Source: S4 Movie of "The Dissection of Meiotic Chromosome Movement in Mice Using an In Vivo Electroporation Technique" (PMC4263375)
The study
The authors electroporate plasmids into the testes of live mice, so that spermatocytes make fluorescent proteins, then image the living cells to study the nucleus at different sub-stages of meiotic prophase I.

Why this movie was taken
It is the pachytene example in a set covering several sub-stages. The cell is a wild-type, untreated spermatocyte from a 21-day-old male, imaged about 24 h after electroporation, at 33°C, on a dish coated with adhesive to stop the cell itself from rotating. Green is GFP-TRF1 (telomeres) together with GFP-SCP3 (chromosome axes), both in the same channel. Blue is Hoechst 33342 (DNA); the paper takes intensely stained blue regions as pericentromeric heterochromatin. Single panel; one frame every 7 s for about 4 min (35 frames). Stacks of 7–12 optical sections 1 µm apart were taken; whether the movie shows a projection or one section is not stated. No clock or scale bar is visible in the frames supplied.

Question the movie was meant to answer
How do the telomeres and the heterochromatin behave over time in a pachytene nucleus, individually and as a whole?

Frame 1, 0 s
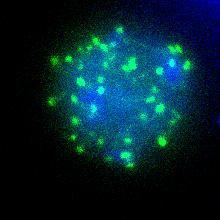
This is the nucleus of a living mouse spermatocyte in pachytene, when homologous chromosomes are fully synapsed, apart from most of the X and Y. From other work, telomeres are anchored in the nuclear envelope, where SUN1 and KASH5 link them to cytoplasmic dynein (PMC10071310); dynein moving on microtubules can drag chromosome ends along the envelope or turn the whole nucleus. Mouse centromeres lie almost at one chromosome end, so pericentromeric heterochromatin should travel with the telomeres beside it. The movie tests whether these parts move independently or as one body; the adhesive helps exclude rolling of the whole cell.

At the start, the telomeres are dispersed rather than gathered in a bouquet: about forty GFP foci are spread across the nucleus and around its rim. Twenty bivalents should give about 40 paired ends, so most ends are probably resolved, although a few lobed foci may be neighbouring ends lying together and some spots may be bits of SCP3. Heterochromatin forms two prominent Hoechst-dense chromocentres, well apart, plus smaller patches near the periphery. Foci sit on or beside them, as expected if several centromeric ends share a chromocentre. SCP3 axes are not clearly resolved, so the pachytene assignment rests on the authors' staging. One frame cannot reveal motion.

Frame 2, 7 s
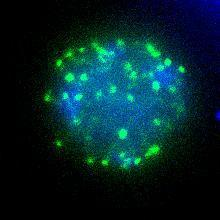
The pachytene nucleus is already moving its chromosomes quickly: within 7 s, the more central chromocentre has moved about 15% of the nuclear diameter to reach the nuclear edge. Nearby telomeres appear to move with it, as expected if centromeric ends are tethered to shared heterochromatin. The other large chromocentre has shifted less, in roughly the same direction, away from its side of the rim, and a telomere doublet beside it has probably slid along the envelope. The small heterochromatin patch at the opposite pole has barely moved, and the nuclear outline has shifted much less than the central chromocentre, so simple drift of the cell cannot explain the pattern.

The shared direction suggests partial turning of the nucleus, probably driven by dynein through SUN1–KASH5, but unequal displacements also allow independent pulling on some ends. Many foci cannot be matched across this interval, and changes in depth could alter their apparent spacing. Telomeres remain dispersed, with no bouquet.

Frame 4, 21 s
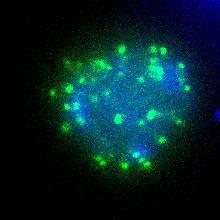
The nucleus keeps its chromosomes moving, but different parts now travel in different directions and at different times. Two bright telomere foci move inward from the pole with the small heterochromatin patch. One makes most of its shift by 14 s and then nearly stops. The other, probably the lobed focus from that rim, continues and accelerates, covering about a quarter of the nuclear diameter in 14 s. The small patch, almost still earlier, now slides along the periphery with its adjacent foci, which supports centromeric ends and heterochromatin moving together.

Foci beside the less mobile chromocentre move toward that pole by 14 s, then partly return. The two large chromocentres shift much less and stay about equally far apart. Rigid rotation alone therefore fits poorly; partial turning plus local dynein pulls on individual ends is more likely. By 21 s a large cluster of foci abuts the other chromocentre, probably converging telomeres, although overlap in depth could mimic this.

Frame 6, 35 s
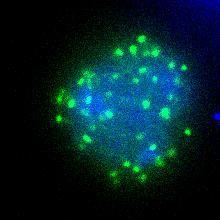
The nucleus now combines partial turning with local chromosome movements. Several rim telomeres shift in the same counterclockwise sense: upward beside the right-hand chromocentre, leftward and down along the opposite upper rim, and probably rightward along the bottom. Yet the left chromocentre moves inward, mostly by 28 s, while the right one shifts little, bringing them closer together in projection. A rigid turn would not do this, so pulls on individual chromosome ends, or tilting in depth, must contribute.

Of the two bright central telomere foci, one probably crosses about a fifth of the nuclear diameter in 14 s. The other nearly pauses, then speeds up after 28 s, as expected if dynein engages different ends at different times. A focus beside the small heterochromatin patch passes to its inner side, so their coupling is loose or the patch has reoriented.

The large cluster at the right chromocentre breaks into smaller foci, so that grouping was transient, whether true convergence or overlap.

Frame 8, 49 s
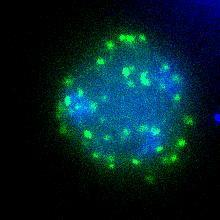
The nucleus keeps turning its envelope-attached telomeres in one sense while its heterochromatin only partly follows. Rim foci still shift counterclockwise on several sides: down the left, up the lower right and leftward across the top. The top ones make a clear shared step by 42 s; whether they then continue or pause depends on how neighbours are matched.

The left chromocentre reverses, moving back toward its rim mostly after 42 s and undoing its approach to the right one, which stays nearly in place. Its inward excursion was therefore temporary, as expected if competing pulls act on the chromosome ends it joins, though tilting remains possible. The small heterochromatin patch moves inward with the focus at its outer edge, again supporting coupling.

The two bright central telomeres advance modestly, then probably jump up to about a fifth of the nuclear diameter by 49 s, joining smaller foci near the right chromocentre. This fits bursts of dynein pulling, but their identities are uncertain, and the grouping may be overlap.

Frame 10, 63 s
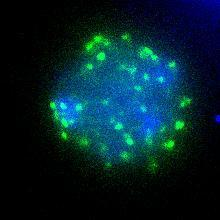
The nucleus turns its envelope-attached telomeres counterclockwise on every side by 56 s, a step of roughly 10°, while its chromocentres follow different courses. The small heterochromatin patch at lower right travels inward by about a seventh of the nuclear diameter, mostly after 56 s. Two of its foci appear to go with it, and the nearest rim telomeres shift counterclockwise by a similar distance. This is the clearest support so far for centromeric ends and heterochromatin moving together.

The right chromocentre shifts up and inward by 56 s, then partly returns. The left chromocentre pauses, then moves farther outward with two overlying foci. Telomeres line the envelope there, which seems to bulge locally; concerted pulling by dynein could do this, though tilting might mimic it.

The two bright central telomeres probably separate: one heads for the upper-left rim, covering about a fifth of the diameter, while the other lags and becomes hard to identify. Their grouping was therefore transient. Turning of the envelope plus regional pulls still fits best.

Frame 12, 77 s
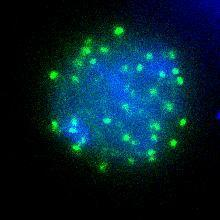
The nucleus now turns its envelope-attached telomeres more coherently: rim foci shift counterclockwise on every side, by about 20° over the two steps. The left chromocentre follows, moving slightly by 70 s, then about an eighth of the nuclear diameter by 77 s, down along its flank and back inward, so its outward excursion was temporary. Three overlying foci roughly keep their arrangement as they travel with it, good evidence that centromeric ends and heterochromatin move as a unit. The right chromocentre shifts only a little. A second, fainter heterochromatin patch slides along the lower envelope in the same sense by about a quarter of the diameter.

The small heterochromatin patch breaks the pattern. It continues inward by 70 s; at 77 s only faint heterochromatin remains there, at the lower end of an upright band reaching the upper centre. Faint Hoechst density already lay in the upper centre at 70 s, so the patch need not have jumped: it may have been drawn out across one face of the nucleus, or other heterochromatin may have come into focus.

The bright telomere that headed for the upper-left rim probably arrives by 70 s and then slides farther along it.

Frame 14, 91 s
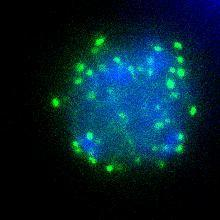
The nucleus continues its counterclockwise turn, most clearly along the left and lower envelope, by roughly 15° more. The isolated left-rim telomere slides down by about a fifth of the nuclear diameter, mostly by 84 s and then more slowly. The left chromocentre travels down and inward in both steps, and the rim doublet beside it goes the same way, again supporting joint movement of centromeric ends and heterochromatin. Telomeres on the right rim shift upward, while the top focus probably first moves inward and then steps left, so the regions do not keep the same pace.

The right chromocentre barely moves by 84 s, then shifts up and left by about a tenth of the diameter relative to the nuclear outline, which itself drifts right. It therefore joins the turn late, as expected if the nucleus is not rigid.

At lower right, the heterochromatin patch that was sliding along the lower envelope becomes compact and reaches the rim, about a fifth of the diameter farther on, with two foci probably keeping pace on its outer side. It was already separate from the small inward-moving patch at 70 s, so the two should not be confused. The upper central patch changes from upright to broad, so it reorients or tilts; whether it is the former small patch stays open.

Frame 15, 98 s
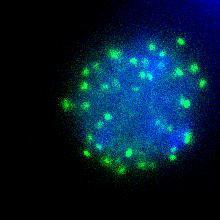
The nucleus now shifts as a whole while its chromosome ends rearrange within it. Telomeres on both the left and right rims move right by roughly 5–8% of the nuclear diameter, so the nucleus or the cell has drifted slightly. The isolated left-rim telomere does little beyond this shared shift, which suggests that its slide along the envelope has stalled. Some bottom telomeres go slightly further, leaving only weak evidence of continued turning.

The left chromocentre moves inward slightly beyond the drift and becomes diffuse as its foci spread around it, so it has probably tilted or changed depth. The lower-right patch moves little more than the nucleus, with bright foci still on its outer side, so its passage along the envelope pauses too. The upper central patch fades as it shifts toward the top of the nucleus, probably turning out of focus.

Telomeres crowded beside the right chromocentre disperse along the envelope, probably pulled separately by dynein, but too many foci change neighbours to trace each path. Drift plus local pulls fits better than steady rotation here.

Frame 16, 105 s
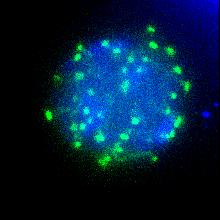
The nucleus continues its counterclockwise turn at the envelope, but most of the apparent movement here is not the nucleus's own. In this one frame everything lies about 15% of a nuclear diameter farther left: extranuclear Hoechst spots and the edge of the recorded field come into view with it, so the image or preparation was displaced. Set against that shift, the isolated left-rim telomere resumes its downward slide by about 8% of the diameter, so its stall was only a pause, while the lower-right patch and its bright outer focus move up.

The right chromocentre and the foci around it almost keep their places, so they give no new evidence of joint movement. On the left, a larger heterochromatin mass now lies higher than the left chromocentre did. Either that chromocentre has risen with its foci, against the turn, or other heterochromatin has come into depth. Heterochromatin also appears along the upper-left edge, where the upper central patch was heading. Together these changes suggest that the nucleus tilts or rolls as well as turning in-plane. Dynein pulling unevenly across the envelope could do this. Several upper-left foci cannot be matched securely.

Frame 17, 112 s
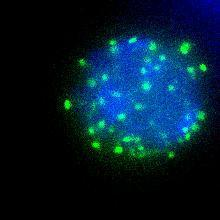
The nucleus lifts heterochromatin on both flanks, so its movement is no longer a simple in-plane turn. The field also returns right by about 15% of the nuclear diameter, undoing its single-frame displacement; extranuclear Hoechst spots leave view with it, so this part is not a chromosome movement. Foci beside the right chromocentre keep nearly the same arrangement and place within the nucleus.

Beyond that shift, the isolated left-rim telomere moves up by roughly a twelfth of the diameter, reversing its counterclockwise slide. The large left heterochromatin mass and the lower-right patch rise by about a tenth, each with some nearby foci, while the right chromocentre's foci hardly rise. The rise on the right fits a counterclockwise turn, but that on the left opposes it; tilting or uneven pulling through SUN1–KASH5 is more likely than in-plane rotation alone. Some right-rim foci probably continue upward and upper-left foci counterclockwise, but several matches are ambiguous. The turning of the envelope is therefore not shared equally by the heterochromatin on its faces.

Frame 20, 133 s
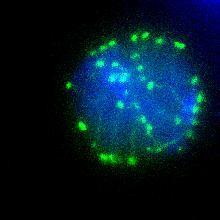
The nucleus resumes turning its telomeres counterclockwise at the envelope while one chromocentre moves differently. The nuclear outline now holds its place, so drift cannot explain this. The isolated left-rim telomere slips down slightly, pauses, then slides about 15% of the nuclear diameter after 126 s, so its reversal was brief. A second left-rim telomere, now visible above it, sinks a little and then stays nearly in place, so neighbours on the same flank part. Bottom foci then step right and several upper ones left.

The lower-right heterochromatin climbs about an eighth of the diameter along the rim with telomeres on its inner and outer sides, again supporting joint movement of centromeric ends and heterochromatin.

The left chromocentre instead rises about an eighth of the diameter by 119 s, carrying an overlying pair of foci, then slows and becomes more compact. It may lie on the near or far face of the nucleus, pulled locally by dynein or swept by rolling. Central foci barely move from 119 to 126 s, then rearrange ambiguously. A faint curved thread near the lower envelope may be an SCP3-labelled axis.

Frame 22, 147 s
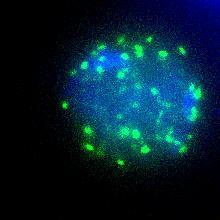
The nucleus now probably rolls in depth as well as turning in-plane, with the fastest movement after 140 s. Its outline hardly drifts, yet the left chromocentre, nearly still until 140 s, then rises about an eighth of the nuclear diameter to the upper-left rim, with several foci still around it. The bright bottom pair appears inside the rim and moves inward, and some central telomeres probably sweep upward too. A shared upward sweep of one face fits rolling better than separate pulls.

Rim telomeres keep their own timing. The bright left-rim telomere that slid down by 133 s is now the lobed lower-left focus; it resolves into two, which separate further, as expected if dynein pulls neighbouring ends unequally, though rolling could also unmask them. The higher left-rim telomere is a different one: it pauses, then slides down by about 15% of the diameter. Right-rim foci instead move up by 140 s, then slip slightly back, ending clustered at both ends of the chromocentre that climbed from lower right.

The curved thread near the lower envelope persists at 140 s, strengthening its reading as an SCP3 axis.

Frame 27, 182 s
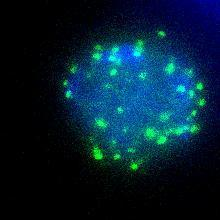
The nucleus rolls to and fro instead of continuing one turn. By 154 s, the three bright lower telomeres sweep up, the outermost by nearly a fifth of the nuclear diameter, and both flanks rise, while the bottommost focus and upper-left chromocentre barely move. The three then sink back toward their starting height by 175 s, and at 161 s the telomere pattern as a whole steps back clockwise by about 10°, the clearest reversal so far. A shared sweep that reverses strengthens the rolling interpretation and suggests that the balance of dynein pulls across the envelope changes within seconds.

The higher left-rim telomere climbs about an eighth of the diameter by 161 s, then stalls as heterochromatin appears beside it. The upper-left chromocentre later moves rightward with several foci, also clockwise, yet bottom foci creep counterclockwise, so local pulls or tilting still contribute. The chromocentre that climbed from the lower right moves up and inward by 161 s, partly returns, then moves inward again.

The separated lower-left pair converges by 161 s and parts after 168 s, so their contact was transient. A lower-right streak beside heterochromatin may be an SCP3 axis or closely spaced telomeres.

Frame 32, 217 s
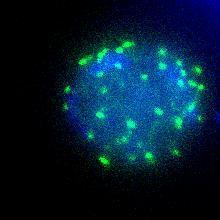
The nucleus resumes a counterclockwise turn of its envelope-attached telomeres, slowly at first and then in one clear step of roughly 10° after 210 s, so the to-and-fro roll was an interlude. Top rim foci step left, pause around 203–210 s, then shift together left and down by about a tenth of the nuclear diameter, with the upper chromocentre making the same step. Left-rim foci slide down; the lowest probably covers about a third of the diameter, mostly by 196 s and again after 210 s. Right-rim foci climb more slowly, and the outline barely drifts.

Left-rim heterochromatin extends into a crescent at 196 s, looks compact at 203 s, and extends again at 210–217 s, with a telomere at its leading lower end. Dynein pulling that end may draw it out, though such quick switching could equally come from heterochromatin rotating into and out of view.

The lower-left telomere pair shifts right by 196 s, then returns, and an inner-left focus rises before sinking, so the turn is not rigid. The lower-right streak changes shape beside heterochromatin, leaving its identity as SCP3 axis or crowded telomeres unresolved.

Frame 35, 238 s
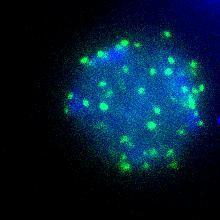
The nucleus stops turning as one and moves its regions separately. Until 224 s, left-rim and upper-left telomeres step counterclockwise; then they stall or partly return. The bright lower-left focus instead keeps sliding right, by about 15% of the nuclear diameter. Right-rim foci nearly stall, while the right chromocentre slips down with a telomere on it, against the earlier turn.

One upper-right telomere probably jumps outward by a tenth of the diameter at 231 s, beyond the main Hoechst boundary. Dynein may be drawing out the envelope locally, though tilting or a mismatched focus is possible. Several inner foci sink, then rise, again suggesting a brief roll.

The left crescent becomes a compact patch between foci, so its lengthening was again transient stretching or a changing view.

Over four minutes, telomeres stayed dispersed while the nuclear envelope turned counterclockwise by roughly 100° in unequal steps, with pauses and one clear reversal. Heterochromatin often travelled with its neighbours, but regional movements overlaid the turn. This fits fluctuating dynein pulls, which this movie does not test directly.

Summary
In this pachytene nucleus, chromosomes stay in rapid, irregular motion while their telomeres remain dispersed. From other work, SUN1–KASH5 links telomeres in the envelope to dynein outside. Uneven pulls could therefore drag single ends or turn the nucleus, carrying centromere-side heterochromatin along.

The main collective movement is a counterclockwise turn of the envelope, roughly 100° in four minutes, in steps of up to about 12° per 7 s. From 0 to 49 s it is small and mixed with regional movements: the left chromocentre moves inward, then back out. Turning is most coherent at 49–91 s, pauses as the nucleus drifts at 98 s, and resumes, most clearly at 126–140 s. The large sideways jumps at 105 and 112 s belong to one displaced frame, not to the nucleus. The nucleus probably rolls to and fro in depth at 140–175 s, with a clockwise step at 161 s. Slow turning then returns, with a clear step at 210–217 s, before regions separate by 238 s. Pauses and reversals suggest a changing balance of forces, but dynein was not tested here.

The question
The movie answers partly. Individual telomeres slide, pause and reverse on their own schedules; one left-rim focus does so at 77–133 s and a different, higher one at 126–168 s. Heterochromatin often moves with adjacent foci, most clearly at 63, 77 and 133 s. One patch is carried along the rim from the bottom to the right side of the nucleus, about 115° between 63 and 161 s, pausing at 91–105 s. Yet chromocentres move unequally, as at 35 and 133 s, so the nucleus does not behave as a rigid body. Collectively, telomeres show stepwise turning and probable rolling, without forming a bouquet. In cultured tubules, pachytene spermatocyte nuclei also rotate, mostly at 0.5–1.5° per second but wiggling without long one-way runs (PMC6096571), so this net turn may be unusually persistent. In the study's nocodazole-treated cell the chromosome pattern is better preserved over 30 s than in its untreated partner, which fits a need for microtubules, but that is one cell each. Seven-second intervals and unstated projection leave many matches, depth movements and patch identities uncertain. One untreated cell cannot establish what is typical of pachytene or identify the motor.

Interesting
1. Some telomeres lie beyond the main Hoechst boundary (0, 98, 133 and 238 s). Early in the movie the diffuse nuclear GFP also extends past that boundary on most sides, so the Hoechst edge is not a reliable guide to the envelope. Sparse peripheral chromatin may stain weakly, or the envelope may be drawn out locally. Position: fairly sure; protrusion: low confidence. A live envelope marker, with and without nocodazole or dynein inhibition, would distinguish these.

2. Left-rim heterochromatin extends into a crescent at 196 s and again at 210–217 s, but is compact at 203 and 238 s. It may stretch and recoil when a telomere is pulled, or simply rotate through the view. Low confidence. Fast 3D imaging with a centromere marker could measure true length against telomere displacement.

3. Neighbouring telomeres meet and part within seconds, as the lower-left pair does at 147–182 s. With homologues already synapsed, this could reflect brief encounters between different bivalents, or resolve unwanted associations. Moderate confidence in transient proximity, low in contact or function. Chromosome-specific live tags and 3D tracking, compared with KASH5-deficient cells (allowing for their defective synapsis), would test it.

